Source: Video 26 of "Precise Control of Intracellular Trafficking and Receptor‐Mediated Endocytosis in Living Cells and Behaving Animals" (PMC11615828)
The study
The authors build inducible dimerization tools, triggered by chemicals or light, that link chosen vesicles or receptors to cytoskeletal filaments, and test what this does to trafficking in cells and animals.

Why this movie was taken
It tests the light-triggered version on vesicles carrying VAMP2, a synaptic vesicle protein. A live COS7 cell co-expresses mCh-Cry2-VAMP2 (red, labels the vesicles) and EMTB-YFP-CIBN (binds microtubules; not displayed). Blue light (488 nm) makes Cry2 and CIBN bind; it was given to the whole cell for part of the recording. The on and off times are not stated in the text available. Top left: whole cell; top right: computed vesicle tracks (mean speed trajectories; colour key not given). White boxes mark the region enlarged below each. The printed clock runs from 0 to 1265 s, about 5 s per frame. Scale bar in the whole-cell view probably 10 µm, as in the matching figure; the enlarged-view bar is not stated.

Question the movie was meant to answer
Does the movement of VAMP2 vesicles differ before, during and after blue light, and if so, how quickly does it change?

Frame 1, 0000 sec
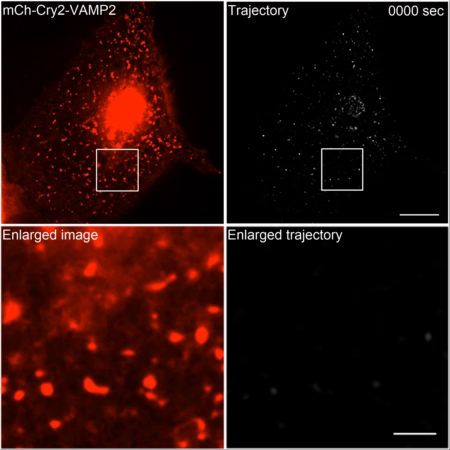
VAMP2 is a v-SNARE anchored in the vesicle membrane by its tail, with most of the protein facing the cytosol, so the fused Cry2 should be exposed on each vesicle's surface. COS7 cells are not neurons and have no true synaptic vesicles; here VAMP2 probably marks post-Golgi carriers and recycling endosomes. Such carriers normally alternate between pauses and runs, driven along microtubules by kinesin and dynein. EMTB, the microtubule-binding part of ensconsin, places CIBN along those same tracks without being a motor itself. Blue light should therefore tether vesicles to the microtubule lattice, testing whether an added static link can override motor-driven transport.

At time zero, the VAMP2 compartments are dispersed through the cytoplasm as separate puncta, around a dense central pool that is probably Golgi and recycling endosomes. In the enlarged region, most are compact, but a few are elongated or bent, perhaps tubular carriers under motor tension, or neighbouring vesicles not resolved from one another. VAMP2 does not outline continuous filaments, which fits an untethered starting state but does not prove it. The trajectory map holds only points because no displacement has accumulated yet, so this frame gives the baseline distribution, and mobility must come from later frames.

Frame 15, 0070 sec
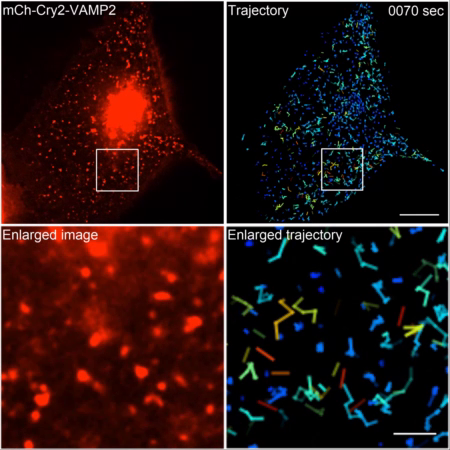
VAMP2 carriers are still trafficking freely, with pauses, local jiggling and short directed runs mixed together, as expected if the vesicles are not yet held on microtubules. Over 70 s in the enlarged region, some puncta wander around one place while others shift, leave or appear. Most tracks stay compact or zigzag, and a minority take long steps. If the whole-cell bar is 10 µm, a typical carrier shifts about 0.1 µm between frames, while the long steps average roughly 0.2 µm/s. At 5 s sampling this may hide faster motor bursts and reversals, and some isolated long steps could be linking errors.

The bent compartment seen at time zero straightens into a rod, draws out a tail by 20 s and is compact by 35 s, which suits either a flexible tubule or two overlapping vesicles. VAMP2 keeps its dispersed distribution and central pool, without lining up along filaments, so this is probably the pre-light baseline. The map fills as tracks accumulate over this first minute, so its growing density does not mean motility is rising.

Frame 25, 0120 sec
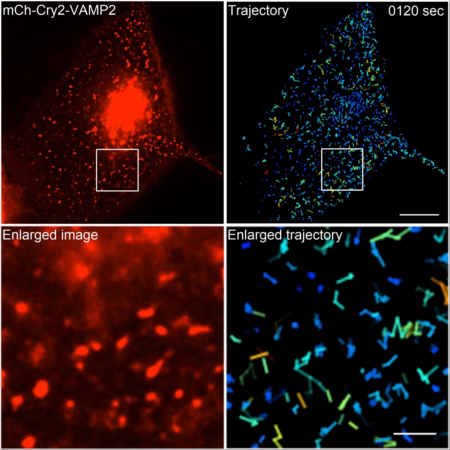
VAMP2 carriers are still mobile, now mostly by local wandering and small steps, so this probably remains baseline trafficking. In the enlarged region, one carrier stays almost in place throughout. The large lower-left compartment also stays near its site while its outline changes, and another carrier creeps slowly and draws out a tail. These could be cargoes paused under opposing motors, held by organelle contacts, or crowded. The tail suggests pulling, but two overlapping vesicles would look similar.

Long-step tracks are fewer in the enlarged region than at 70 s, but across the cell the typical shift per frame is unchanged at about 0.1 µm, so there is no cell-wide slowing. The local loss may be chance variation in motor runs or fewer linking errors. VAMP2 also shows no new alignment along filaments.

Earlier tracks fade out after about a minute, so the map is a rolling window, and the loss of long tracks partly reflects older runs expiring.

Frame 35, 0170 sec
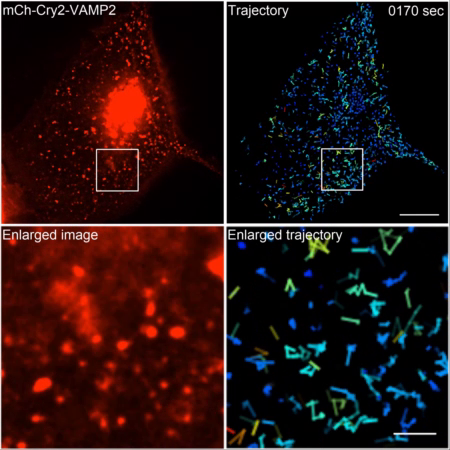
VAMP2 carriers keep trafficking in a mixture of loosely confined and moving states, so this still looks like baseline, with no sign that microtubules have captured them. In the enlarged region, the large lower-left compartment and a mid-field carrier remain near their sites. Another carrier appears by 130 s and then lingers, changing orientation, for about 40 s. Such wobbling without travel fits a pause or loose hold, and shows that low net movement does not require Cry2–CIBN tethering.

Two neighbouring carriers draw together, look like one elongated body at 135 s, then separate again. This favours close contact or overlap over fusion, and weakens any reading of elongated shapes as single stretched tubules. The tailed carrier is no longer recognizable by 160 s; it may have left the focal plane, moved or divided.

A diffuse VAMP2 streak strengthens by 170 s, probably out-of-focus membrane. Being isolated, it is not evidence of filament decoration. Tracks remain mixed, without a cell-wide slowdown.

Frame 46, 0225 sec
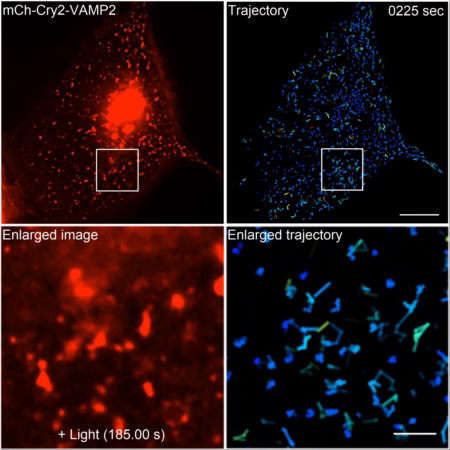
Blue light has probably begun to hold VAMP2 carriers on microtubules. The light label first appears at 185 s and reads 185 s throughout, so it gives the onset and makes the earlier frames the baseline. Across the cell, a typical carrier's shift per 5 s falls from about 0.10 µm to roughly 0.06–0.07 µm within 10 s of the label, and to about 0.05 µm by 225 s, if the whole-cell bar is 10 µm. Tracks become compact more slowly because older ones take time to fade. This fits CRY2–CIBN recruitment, which takes under 10 s in other cells (PMC5309899), with several links per vesicle resisting motors.

Between 180 and 185 s, carriers jump as far as they normally move in about a minute, and the cell dims. The recording was probably interrupted or refocused there, so the true delay after light is less certain than the clock suggests. From 185 s, most large carriers in the enlarged region keep their places.

The hold is incomplete: two small carriers close up into one elongated body, and another draws out a thin tip. Motors may be pulling on anchored membrane, or membrane may be spreading along a filament. Cry2 also self-associates in blue light, so vesicle clustering could contribute. Lingering carriers existed before light, and no filament pattern is evident, so capture remains an inference.

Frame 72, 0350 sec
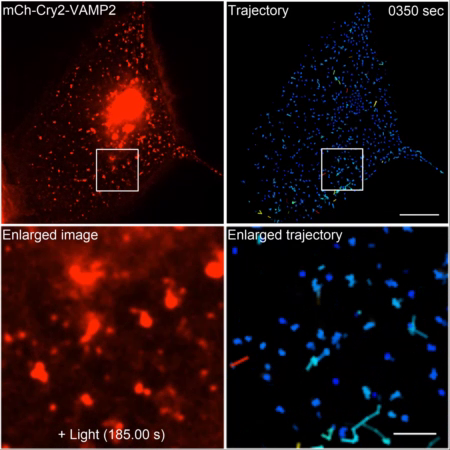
VAMP2 carriers, already slowed, tighten further under continued light, as accumulating tethers would predict. Their typical shift per 5 s falls only from about 0.05 to 0.04 µm by about 300 s, if the whole-cell bar is 10 µm, and then stays flat, so most of the slowing came in the first 40 s of light. Zigzag tracks are still common at 225 s and shrink progressively, until at 305–350 s most are compact spots across the cell; part of that lag is the map's slow fading. A fast start followed by a slower build-up probably means each vesicle gains more Cry2–CIBN links.

In the enlarged region, the large carriers keep their neighbours and creep only slightly, perhaps with drifting microtubules or the cell itself. They still change shape: one loses its thin tip, rounds up and later extends a short side projection, so membrane remains deformable while held. Small puncta gather around a central carrier, while another pair separates, touches and separates again. This fits local contact, with Cry2 clustering possible but no clear fusion.

A few long tracks persist, mainly toward the nearby cell edge, perhaps from carriers with too few links or sparse microtubules. An isolated straight step may be a linking error. VAMP2 still outlines no filaments.

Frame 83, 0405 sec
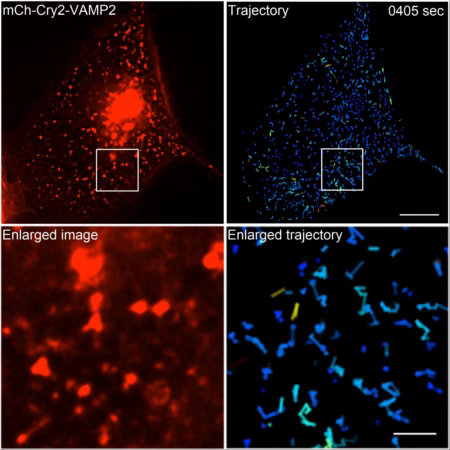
VAMP2 carriers begin to regain mobility after blue light ends. The light label is still present at 365 s and gone at 370 s, giving 3 min of light. From 370 to 405 s, a typical carrier shifts about 0.06 µm per 5 s across the cell, roughly half again as far as in the last minute of light but well short of the 0.10 µm seen before it. That supports light-dependent, reversible tethering.

The switch itself is hard to time. Between 365 and 370 s, carriers jump farther than they had moved in any minute of light, many look sharper, and a ring-shaped compartment comes into view, so the recording was probably paused or refocused. Tracks that seem to open at 370 s partly reflect that jump, and their lengthening to 405 s is partly accumulation. The larger steps in later frames are the firmer evidence. CRY2–CIBN dissociation takes about 5 min in other cells (PMC5309899), so motors may win once a carrier loses enough links, before every link is gone.

Recovery is partial: long runs remain rare and several large carriers hold their places. Two neighbours converge by 385 s, then part slightly, while a small body appears beside the central carrier, favouring contact over fusion.

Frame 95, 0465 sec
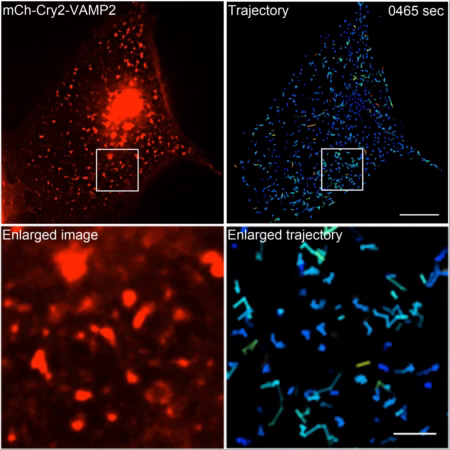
VAMP2 carriers keep regaining mobility, now about 100 s after blue light ended, as expected if motors win gradually while Cry2–CIBN links fall away in the dark. Across the cell, the typical shift per 5 s rises from about 0.06 to 0.07 µm, if the whole-cell bar is 10 µm, and in the enlarged region more tracks open into connected zigzags and multi-step paths. Because this continues well past the switch-off, it cannot be explained by a pause in recording at that moment.

Two neighbouring carriers part by 425 s. One becomes V-shaped by 445 s, and by 455 s an elongated body lies nearer its former partner, with fainter membrane left behind. Motors may have pulled a tubule apart, or two overlapping carriers may have separated. The central carrier stretches and creeps roughly 0.7 µm.

Release is uneven: the large lower-left carrier stays near its site, as does a ring-shaped compartment, probably an endosome with VAMP2 in its limiting membrane. Size, residual links or ordinary pausing could hold them. Many tracks across the cell remain compact, so recovery is still incomplete.

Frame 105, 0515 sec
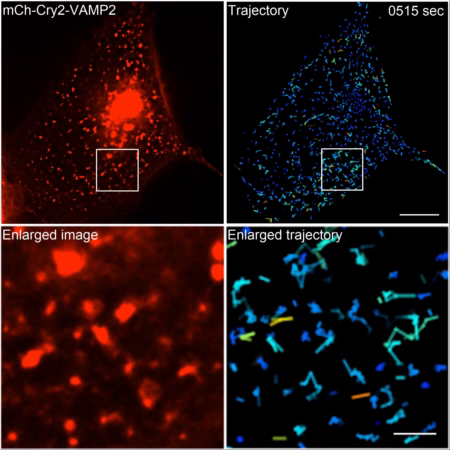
VAMP2 carriers keep loosening about 150 s after blue light ended, consistent with further loss of Cry2–CIBN links. Their typical shift per 5 s reaches about 0.08 µm across the cell, if the whole-cell bar is 10 µm, still below the 0.10 µm seen before light. In the enlarged region, zigzag and multi-step paths are now common, and tracks have also lengthened toward the cell's edges. Tracks over the central pool remain compact, but they were mostly compact before light too; crowding could both limit movement and confuse tracking there, so this need not mean residual tethering.

Membrane shape changes are brisk. The large upper carrier sends out a projection by 480 s that is gone by 490 s, suggesting brief motor pulling, or a small carrier passing beneath it. The previously held lower-left carrier loses its tail, shifts slightly and by 515 s stretches in a new direction, so its hold is probably weakening.

Two neighbouring carriers meet by 480 s and stay one body from 490 to 515 s. Fusion is possible, but earlier pairs separated again, and unresolved contact would look the same.

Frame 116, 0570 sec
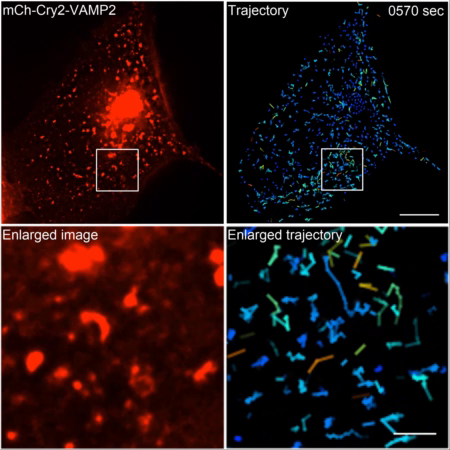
About 200 s after blue light ended, VAMP2 carriers again make sustained journeys, so some can now outrun their remaining Cry2–CIBN links. In the enlarged region, the body that stayed joined from 490 to 515 s separates by 535 s, which favours contact over fusion, though fusion then fission would look similar. One part meets the central carrier, leaves by 550 s and reaches the large upper carrier by 555 s. That is roughly 1.7 µm in 10 s if the whole-cell bar is 10 µm, probably a slow or interrupted motor run. It stays as a side lobe, so docking is plausible but overlap remains possible.

The central carrier puts out a thin tail and side arm by 535 s, perhaps under motor pull, then shortens. A neighbouring punctum touches it at 565 s, and at 570 s the two look like one hooked body, so the hook is more likely two carriers in contact than one membrane being bent. The lower-left carrier and the ring-shaped endosome largely keep their places. Across the cell, the typical shift per frame stays close to its 515 s value, so recovery may be slowing.

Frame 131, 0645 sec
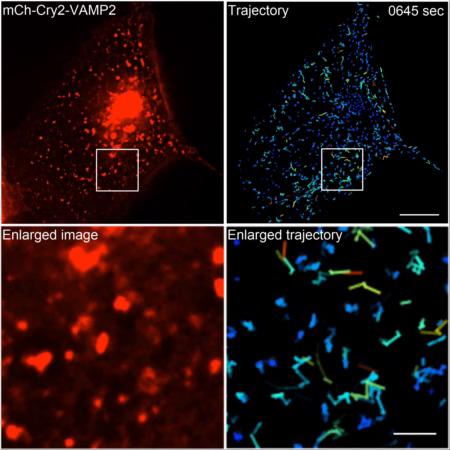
About 280 s after blue light ended, VAMP2 carriers are still remodelling and moving, but recovery seems to have levelled off. Tracks across the cell keep the same mixture of compact spots, zigzags and occasional long steps, and the typical shift per 5 s holds at about 0.08 µm if the whole-cell bar is 10 µm, roughly four-fifths of its pre-light value. Further loss of Cry2–CIBN links may now matter less than the carriers' ordinary pausing, although a few remaining links, or a change in focus, could explain the shortfall.

In the enlarged region, the hooked central body narrows into two touching parts by 585 s, which are clearly apart by 605 s. One part stays nearby and becomes a compact oval, while the other grows fainter and breaks up or leaves focus. Two carriers that had come into contact would part this way, although opposing motor pulls on a tubule are not excluded.

The lobe on the large upper carrier shifts along its edge by 585 s and has largely gone by 605 s, favouring brief docking or overlap over fusion. The lower-left carrier stretches and becomes wedge-shaped without travelling far, and the ring-shaped endosome stays in place. Motility and local holding therefore coexist, as they did before light.

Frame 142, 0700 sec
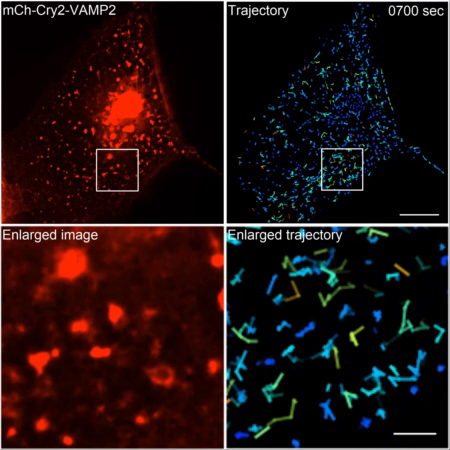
About 335 s after blue light ended, VAMP2 carriers again mix slow local movement with occasional larger steps, as before light, though somewhat less vigorously: the typical shift per 5 s stays near 0.08 µm, against 0.10 µm before light. Across the cell, compact and zigzag tracks keep a similar mix, supporting a plateau, although connected multi-step paths are more common in the enlarged region.

There, the central oval turns almost a right angle by 675 s and ends as a two-lobed body near its starting site. This suggests a carrier pivoting on few attachments, or two overlapping ones. The large upper carrier stretches sideways until 680 s, then rounds up by 700 s, as if a motor pull had ceased or a neighbour had moved under it.

The ring-shaped endosome, which had stayed in place for minutes, moves about 1 µm by 685 s and another 1 µm by 690 s, if the whole-cell bar is 10 µm. It then drifts partly back. Its intermediate position favours one endosome making a short run, so it was probably only pausing before. The lower-left carrier still barely travels, although most Cry2–CIBN links should be gone by now, so its immobility probably has another cause.

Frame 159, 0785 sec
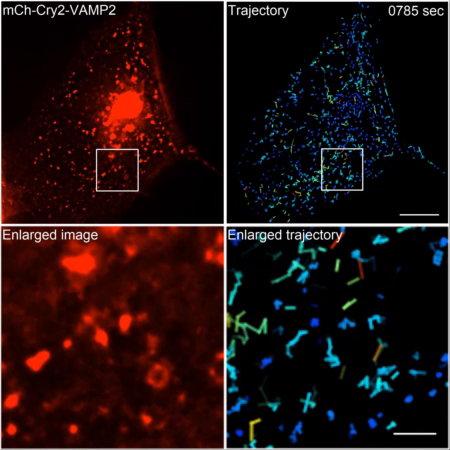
About 420 s after blue light ended, VAMP2 carriers show steady mixed trafficking, and recovery remains at its plateau. In the enlarged region, long connected paths thin out by 745 s and some longer steps return by 785 s, with no light label present. This is probably ordinary variation in motor runs, so a small local drop in motility is weak evidence of tethering; only the cell-wide tightening under light stands out.

The large upper carrier puts out a projection by 715 s that is gone by 730 s, again a brief pull or a passing neighbour. The lower-left carrier's small companion separates by 715 s and then lingers nearby, which favours contact over fusion, while the lower-left carrier itself changes shape but barely travels.

The first ring-shaped endosome wanders within about 1 µm. A second ring appears at the region's edge by 740 s, moves inward by 770 s, lies beside the large upper carrier at 780 s and is gone by 785 s. If it is one endosome, it crossed about 2 µm in 10 s, a motor-like pace, before leaving focus; a different ring coming into view could look the same.

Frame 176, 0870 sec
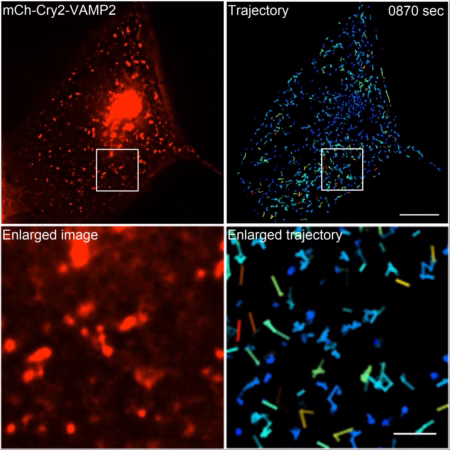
About 505 s after blue light ended, VAMP2 carriers keep their plateau of mixed trafficking while their shapes and contacts change quickly, as loosely held cargo under motor pull might do. Tracks across the cell still mix compact spots and zigzags. Longer steps increase modestly in the enlarged region, though isolated straight ones may be linking errors.

There, the central oval meets its neighbour in a V by 815 s, and the two part, touch again at 830 s and are apart by 835 s, again favouring contact over fusion. The oval then becomes a thin rod by 840 s, a dumbbell at 845–855 s and a string of small puncta by 870 s. This could be a tubule being stretched and divided, or a cluster of vesicles whose members shift against one another.

The lower-left carrier shows a thin stalk by 825 s. A separate small body, already in view below it at 785 s, moves closer and lies just beneath it by 870 s, so this is one carrier approaching another rather than budding, with the stalk perhaps a thin bridge or tubule. The ring-shaped endosome gains a bright spot at its rim by 855 s and becomes an irregular wedge by 870 s, from docking, tubulation or tilting out of focus.

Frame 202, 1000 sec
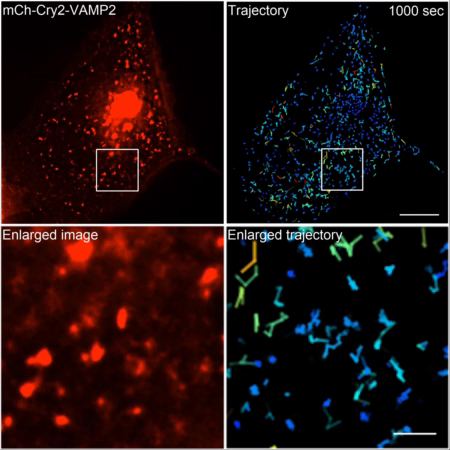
About 635 s after blue light ended, VAMP2 carriers continue their steady mixed trafficking. Across the cell, compact spots, zigzags and occasional long steps persist with no cell-wide tightening. In the enlarged region, isolated long steps thin out after 935 s while connected paths remain, probably ordinary variation or fewer linking errors.

There, the string of puncta returns to a dumbbell and gathers into one compact body by 915 s, which favours a loose cluster, or a tubule still joined by thin membrane, over completed division. It or a neighbouring punctum apparently joins the next carrier by 935 s, forming a curved body at 955 s. By 980 s this gives two bodies, one with a trailing tail, which lie about 2 µm apart at 1000 s if the whole-cell bar is 10 µm. Transient contact remains likelier than lasting fusion, with motors probably drawing the carriers apart.

The endosome's ring returns by 880–890 s, making its wedge shape a passing change, perhaps tilt or docking. It gains a rim spot by 980 s and fades by 1000 s.

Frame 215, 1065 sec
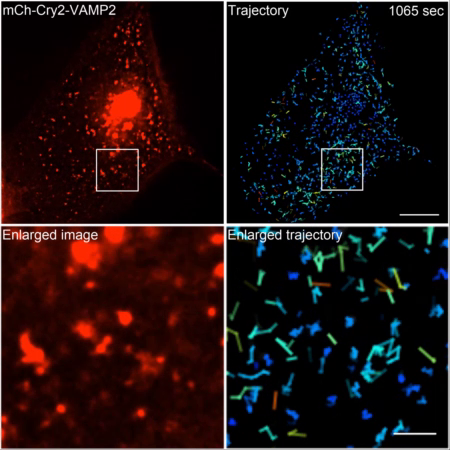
About 700 s after blue light ended, VAMP2 carriers keep the same mixed trafficking, with contact and shape change outpacing net travel. Across the cell, longer connected tracks thin modestly while zigzags persist. In the enlarged region, isolated long steps increase from 1035 s, so no common slowdown or speed-up is evident; ordinary motor variation and linking errors can explain both.

The lower-left carrier and its upper neighbour converge, touch by 1045 s and look like one oval at 1055 s. By 1065 s this becomes a bent, elongated body with a punctum at its base. Fusion is possible, but docking or overlap would look alike, and earlier pairs separated. The large upper carrier's downward bulge shrinks by 1045 s, while a second large compartment moves in beside it.

The endosome's ring returns by 1010–1020 s, so its fading was probably a focus change, then it becomes an irregular patch by 1035 s. Tilting, tubulation or clustering could produce that.

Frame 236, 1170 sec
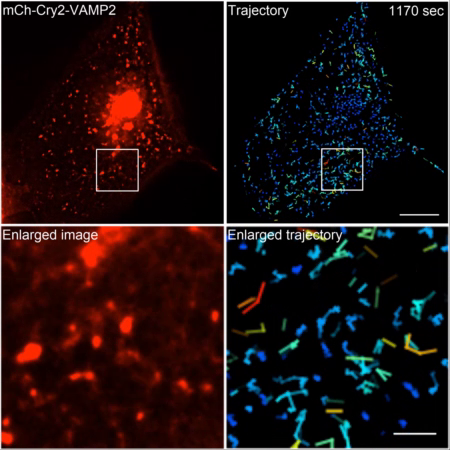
About 805 s after blue light ended, VAMP2 carriers still show mixed trafficking, with no return to the cell-wide tightening seen under light. Longer steps increase in the enlarged region by 1170 s, some probably linking errors. Tracks also run in single file along the thin process at the cell's edge, as they have on and off since the baseline. Its narrow width would align carriers' paths without any Cry2–CIBN capture, so this ordering is not evidence of tethering.

The lower-left carrier's two parts separate by 1085 s, so their union at 1065 s was contact rather than completed fusion. They touch again by 1100 s, are still two-lobed at 1130 s and form one compact body by 1150–1170 s; fusion is now more plausible, but close packing would look the same.

The endosome alternates between ring and irregular patch, returning as a ring at 1085 and 1155 s and fading to an arc by 1170 s. This favours repeated tilting, focus shifts or reversible deformation over permanent breakup.

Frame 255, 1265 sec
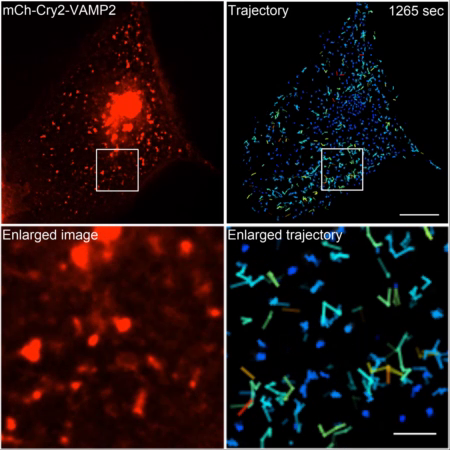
About 900 s after blue light ended, VAMP2 carriers keep their mixed trafficking, so release from the light-induced hold has lasted to the end of the recording. Compact spots, zigzags and occasional longer steps persist across the cell. In the enlarged region, the lower-left carrier becomes triangular and the central carrier heart-shaped, yet neither travels far. A lower punctum keeps its place until 1250 s, then becomes a rod by 1265 s, through motor pulling or the arrival of a second carrier. The endosome is a clear ring again at 1255–1260 s and only a faint one at 1265 s, so it has not broken up.

Over the whole movie, carriers slow within about 10 s of the light label, tighten further over about 2 min, step farther again from the first frames after light and level off about 2 min later, with typical shifts near four-fifths of the pre-light value. That fits reversible Cry2–CIBN tethering to microtubules. Probable pauses or refocusing at both switches blur the timing. Without visible filament alignment or a Cry2-only control, clustering or a direct effect of light remains possible.

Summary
VAMP2 carriers in this COS7 cell, probably post-Golgi and recycling vesicles, alternate between pausing, local wandering and short runs, presumably driven by kinesin and dynein. From 0 to 180 s they show this mixed baseline, typically shifting about 0.10 µm per 5 s if the whole-cell bar is 10 µm. Blue light, labelled from 185 to 365 s, should join Cry2 on the vesicles to CIBN on microtubules. The typical shift drops to 0.06–0.07 µm within 10 s, about 0.05 µm by 225 s and 0.04 µm by about 300 s, as if accumulating links increasingly resist motors. Held carriers still creep and change shape.

After light ends, the shift is about 0.06 µm from 370 s, climbs from about 430 s and levels off near 0.08 µm by roughly 480–515 s, about four-fifths of baseline. Sustained journeys are seen by 555 s. Mixed trafficking then persists to 1265 s, while carriers keep touching, separating and remodelling. This fits reversible tethering that motors overcome as links are lost. Microtubules are not displayed and VAMP2 never outlines filaments, so their role is inferred.

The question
Yes: VAMP2 carriers move less during blue light and largely recover afterwards. Their typical shift falls by more than half. Most of the drop comes within 40 s of the light label, with slower tightening to about 300 s. Movement is already greater in the first frames after light (370–375 s) and plateaus roughly 2 min later, without fully regaining its pre-light level.

The movie answers clearly that movement differs, but only partly how fast it changes. At both switches (180–185 and 365–370 s) carriers jump as far as they otherwise move in a minute or more, so the recording was probably paused or refocused, and it is unknown how much light or darkness fell in those gaps. Bleaching and focus changes could also affect the comparison of late and early movement. With one cell and no Cry2-only or light-only control, it cannot prove microtubule tethering as the cause.

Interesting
1. Recovery has two steps: carriers are already half again as mobile in the first frames of darkness, then gain more over about 2 min. CRY2–CIBN dissociation takes about 5 min in other cells (PMC5309899), so motors may win once links fall below a threshold. Confidence is low for the speed of the first step, because an unrecorded minute or a refocus at the switch could create it, and moderate for the slower one. Uninterrupted imaging, Cry2 variants with different lifetimes and motor inhibition would test this.

2. Carriers repeatedly touch and part, before, during and after light (135, 350, 535, 835 and 1085 s). This could be docking without fusion, or overlap in projection. Confidence is high for the encounters, low for docking. Two-colour vesicle populations with content-mixing reporters and super-resolution imaging would separate these.

3. Light slows carriers to a similar extent from the margin of the central pool to the periphery, and they recover to a similar level there. Only tracks over the pool itself stay compact, and those were mostly compact before light. Tethers therefore seem available throughout the cytoplasm. Confidence is moderate outside the pool and low within it, where signal is saturated. Displayed microtubules, and Golgi and endosome markers with sparse photoactivation, would test this.

